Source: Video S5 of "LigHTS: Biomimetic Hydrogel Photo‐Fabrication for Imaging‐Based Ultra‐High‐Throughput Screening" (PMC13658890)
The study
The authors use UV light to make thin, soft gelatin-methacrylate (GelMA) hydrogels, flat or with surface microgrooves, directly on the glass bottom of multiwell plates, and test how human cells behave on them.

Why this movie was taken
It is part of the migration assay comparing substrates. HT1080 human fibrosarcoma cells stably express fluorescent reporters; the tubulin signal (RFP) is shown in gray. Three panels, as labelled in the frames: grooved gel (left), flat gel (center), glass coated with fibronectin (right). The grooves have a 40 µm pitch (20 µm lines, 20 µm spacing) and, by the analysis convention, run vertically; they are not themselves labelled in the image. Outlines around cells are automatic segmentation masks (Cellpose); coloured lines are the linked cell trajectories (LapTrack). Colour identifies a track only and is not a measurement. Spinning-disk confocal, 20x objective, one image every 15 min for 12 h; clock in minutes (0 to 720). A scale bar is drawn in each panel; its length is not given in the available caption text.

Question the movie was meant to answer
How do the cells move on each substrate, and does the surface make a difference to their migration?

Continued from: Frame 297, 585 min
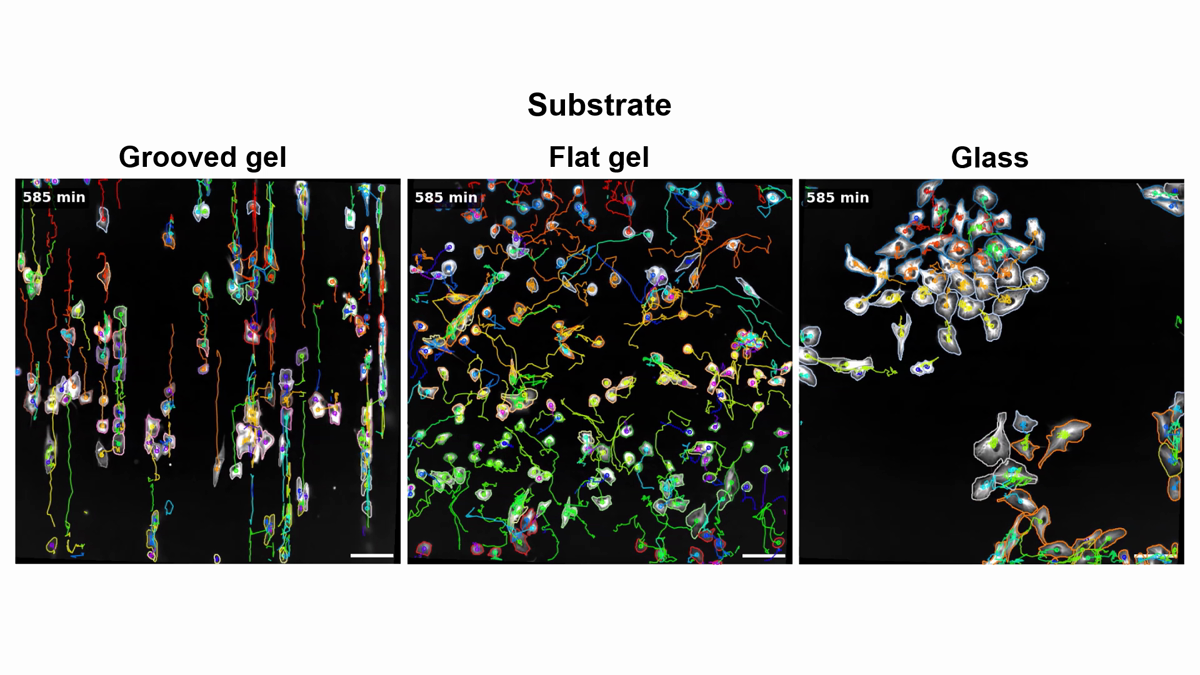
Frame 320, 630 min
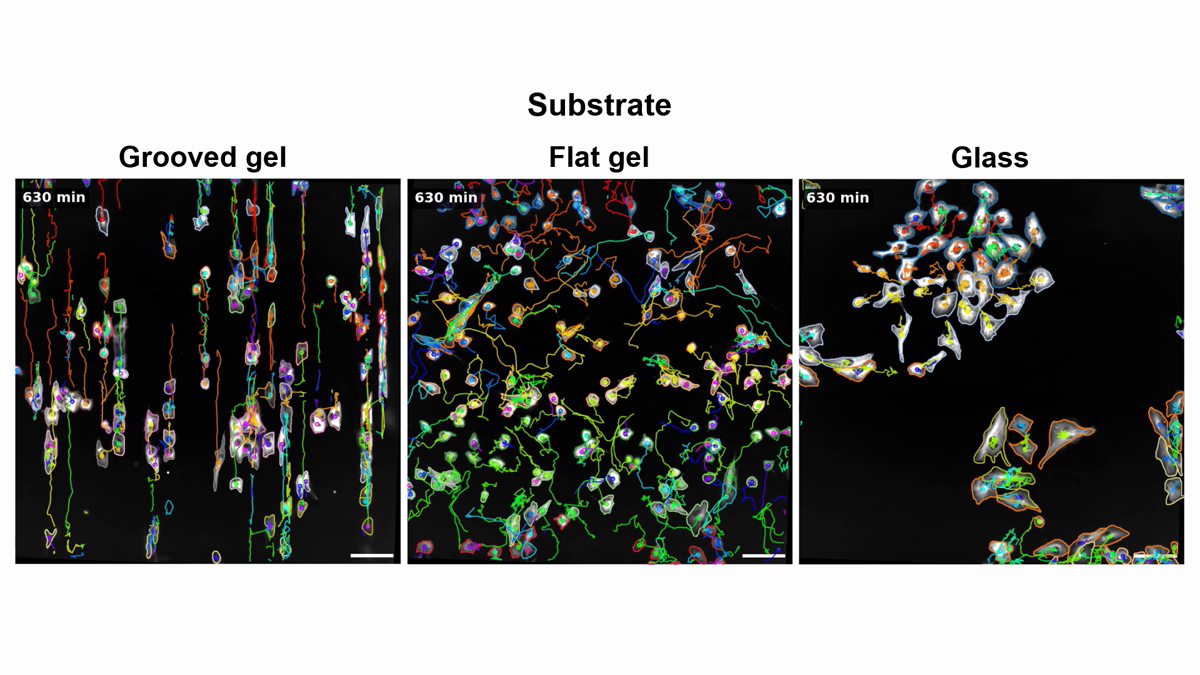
On glass, many cells on one side of the cluster now pull in and round up almost together. From 600 min, broad polygons become angular or star-shaped and gaps widen, and by 615–630 min several have collapsed into small balls in place; the area covered by the cluster's cells falls by about a fifth. Rounded cells here have repeatedly gone on to divide, so a partly synchronous wave of mitotic entry is the likeliest cause; contraction from stress could look similar until daughters appear. One lower cell narrows and stands clear. Another cell, in the lower group, rounds up by 630 min. The chain's two daughter bodies draw out end to end into a spindle-like pair pointing toward the cluster. A large cell in the lower group narrows, while the tailed cell keeps its tail and barely advances, consistent with slow rear release.

On the flat gel, a faint, broad cell near the lower edge draws out obliquely, while the diagonal stream persists.

On the grooved gel, one isolated cell advances toward the bright central group, which moves little. Guidance still favours cells with open groove ahead.

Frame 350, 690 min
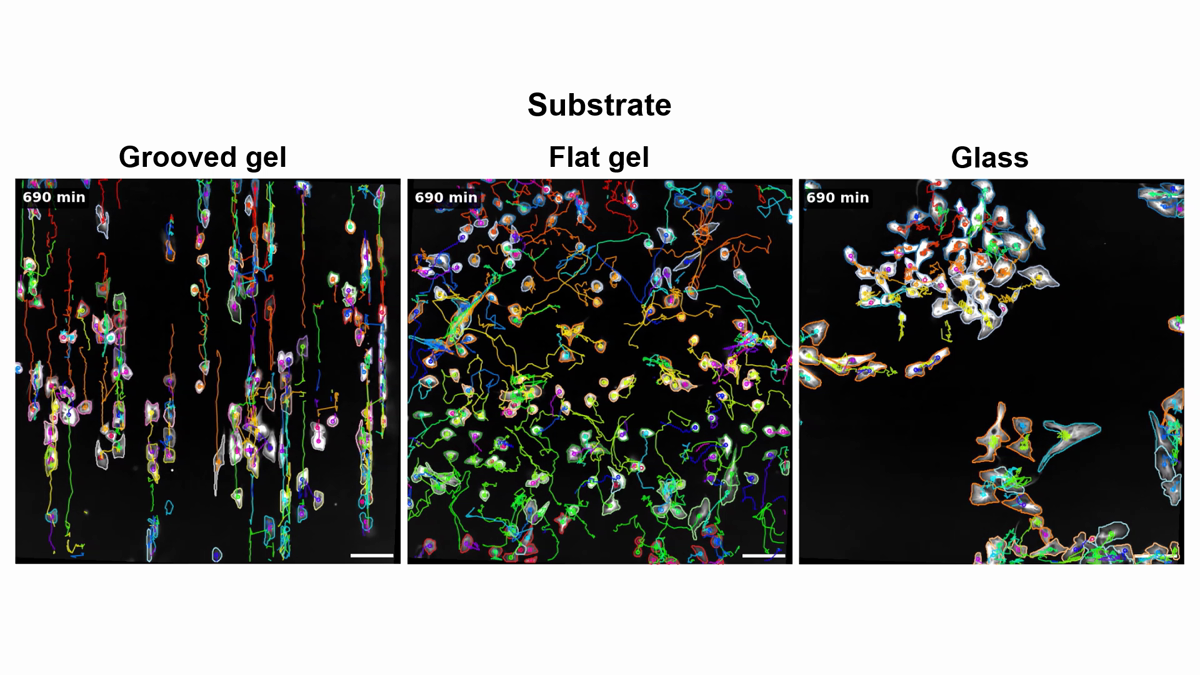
On glass, the wave of rounding turns out to be a wave of division. Between 645 and 690 min at least six of the cluster's rounded cells become touching pairs and respread beside each other, so the cluster fills with small, bright new cells. The area its cells cover is lowest near 660 min and then rises again, as expected when mothers release their adhesions and daughters rebuild them. A shared cell-cycle phase, perhaps from common ancestry or plating, could explain the timing. The two cells that had drawn clear below also round up: one is no longer visible at 675–690 min, having lifted out of focus, detached or died, while the other begins to lengthen again by 690 min without an obvious sister. The rounded cell in the lower group splits by 660 min. Away from these, a broad cell narrows into a long neck, and the tailed cell keeps its tail with little advance.

On the grooved gel, the bright central mass partly resolves into files, suggesting topography can reassert itself over contacts, and a lone cell near the bottom moves along its groove.

On the flat gel, the diagonal stream persists and headings stay mixed.

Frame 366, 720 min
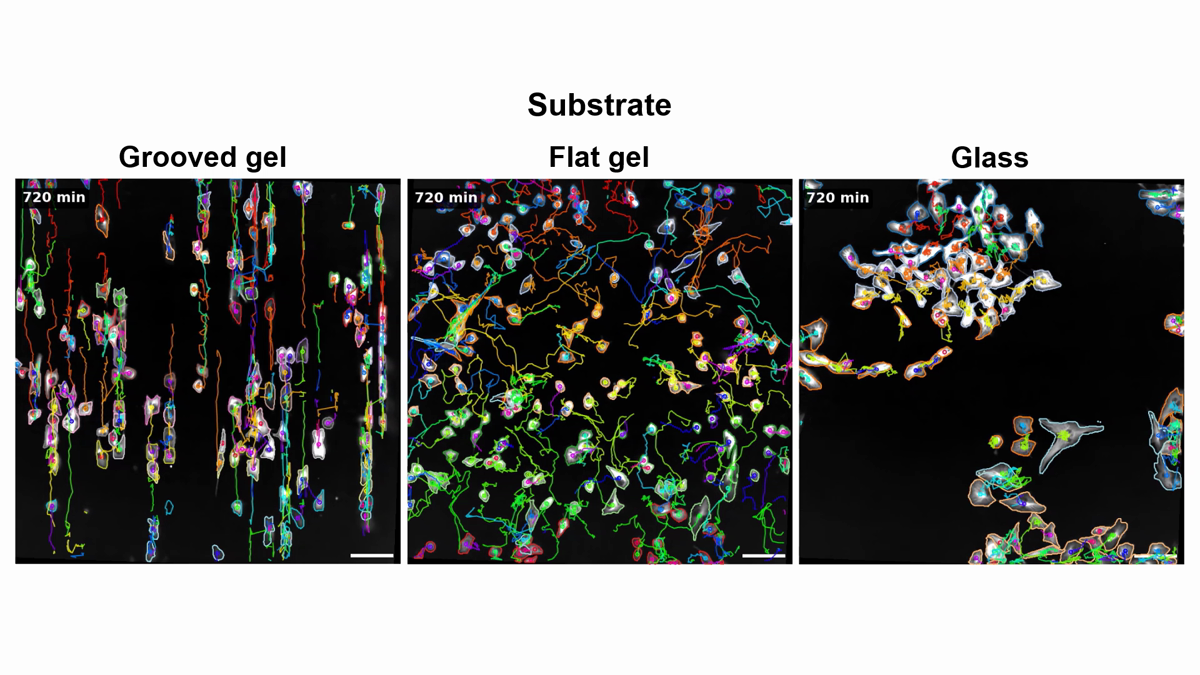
On glass, daughters keep respreading while further cells round up. The area covered by the cluster's cells is still recovering. Near where a rounded cell had disappeared, a touching round pair is now visible at 720 min; it probably divided out of focus and came back into view, though it could have come from a neighbour. The long-necked cell thins to a narrow spindle by 705 min and becomes a small ball by 720 min, almost on the spot; mitotic rounding is likely after so many examples, but no daughters are seen before the movie ends. Its tailed neighbour extends three arms with little net movement. The other cell below the cluster has lengthened into a narrow body, which favours respreading over death. The chain's daughter pair remains two adjoining bodies.

On the grooved gel, a long, thin cell shortens along its groove and is now outlined as two end to end, while the bright central group and packed files persist. On the flat gel, the diagonal stream remains.

Over 12 hours, grooves aligned paths without choosing a direction, the flat gel allowed winding travel, and glass gave slow outward spreading of one cluster, reshaping in place and frequent division. Because cells on glass started more clustered, adhesion and crowding remain unseparated.

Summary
HT1080 cells move by protruding, gripping the matrix through integrins and contracting their rear; microtubules, seen through RFP-tubulin, help maintain polarity. Each surface shifted that balance differently. On the grooved gel, many cells were already elongated along the grooves at 0 min, and by 90–270 min free cells travelled along them in both directions. They slowed or stopped at groups. Packed files persisted to 720 min but stretched slowly from their open ends, one by roughly 200 µm, and gained cells by arrival and probably by division. On the flat gel, mostly compact cells followed winding, unaligned paths and repeatedly elongated and shortened, while one diagonal stream stayed aligned from about 180 min. On glass, broad cells reshaped nearly in place and the cluster widened by about 40% by 405 min without dispersing. Cells there then rounded and divided, singly from about 255 min and as a wave in the cluster between about 600 and 700 min.

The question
Largely answered for direction, partly for distance. About 70% of the visible track length on the grooved gel lies within 20° of the grooves at 720 min, against about 15% on the flat gel and 16% on glass, where randomly oriented paths would give 22%. Because the two gels share a material and differ in topography, this supports contact guidance. Grooves set an axis without choosing a way along it. Tracks on glass are short, but this is less easily explained: glass differs in stiffness and ligand, its cells began clustered and broader at 0 min, and many stopped to divide. With one field per substrate, crowding and possible tracking errors, the movie cannot rank speeds or isolate stiffness.

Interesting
First, packed files on the grooved gel move far less than nearby free cells, yet lengthen from an open end while the other end stays fixed. Guidance may create one-dimensional traffic jams that relax outward, through blocking, contact inhibition, adhesion or pressure from division. I am fairly sure of the pattern, not the cause. Vary seeding density, remove end cells by laser, block N-cadherin and arrest division.

Second, the diagonal stream on the flat gel stays aligned for about nine hours while other cells lose their orientation. Neighbours, deposited matrix or a local gel defect could stabilize polarity. I am moderately sure it is a persistent structure. Image the gel surface and fibronectin, and check whether newcomers align after the stream is removed.

Third, many cells in the glass cluster round and divide within about an hour and a half of each other, and one two-nucleus cell appears to divide into three at once near 300 min. Common ancestry or plating could synchronize the cluster; a binucleate mother with extra centrosomes could divide abnormally. I am confident of the wave of division, less of its cause or of the three-way split. Add chromatin, centrosome and cell-cycle reporters, and compare more fields and lower light doses.

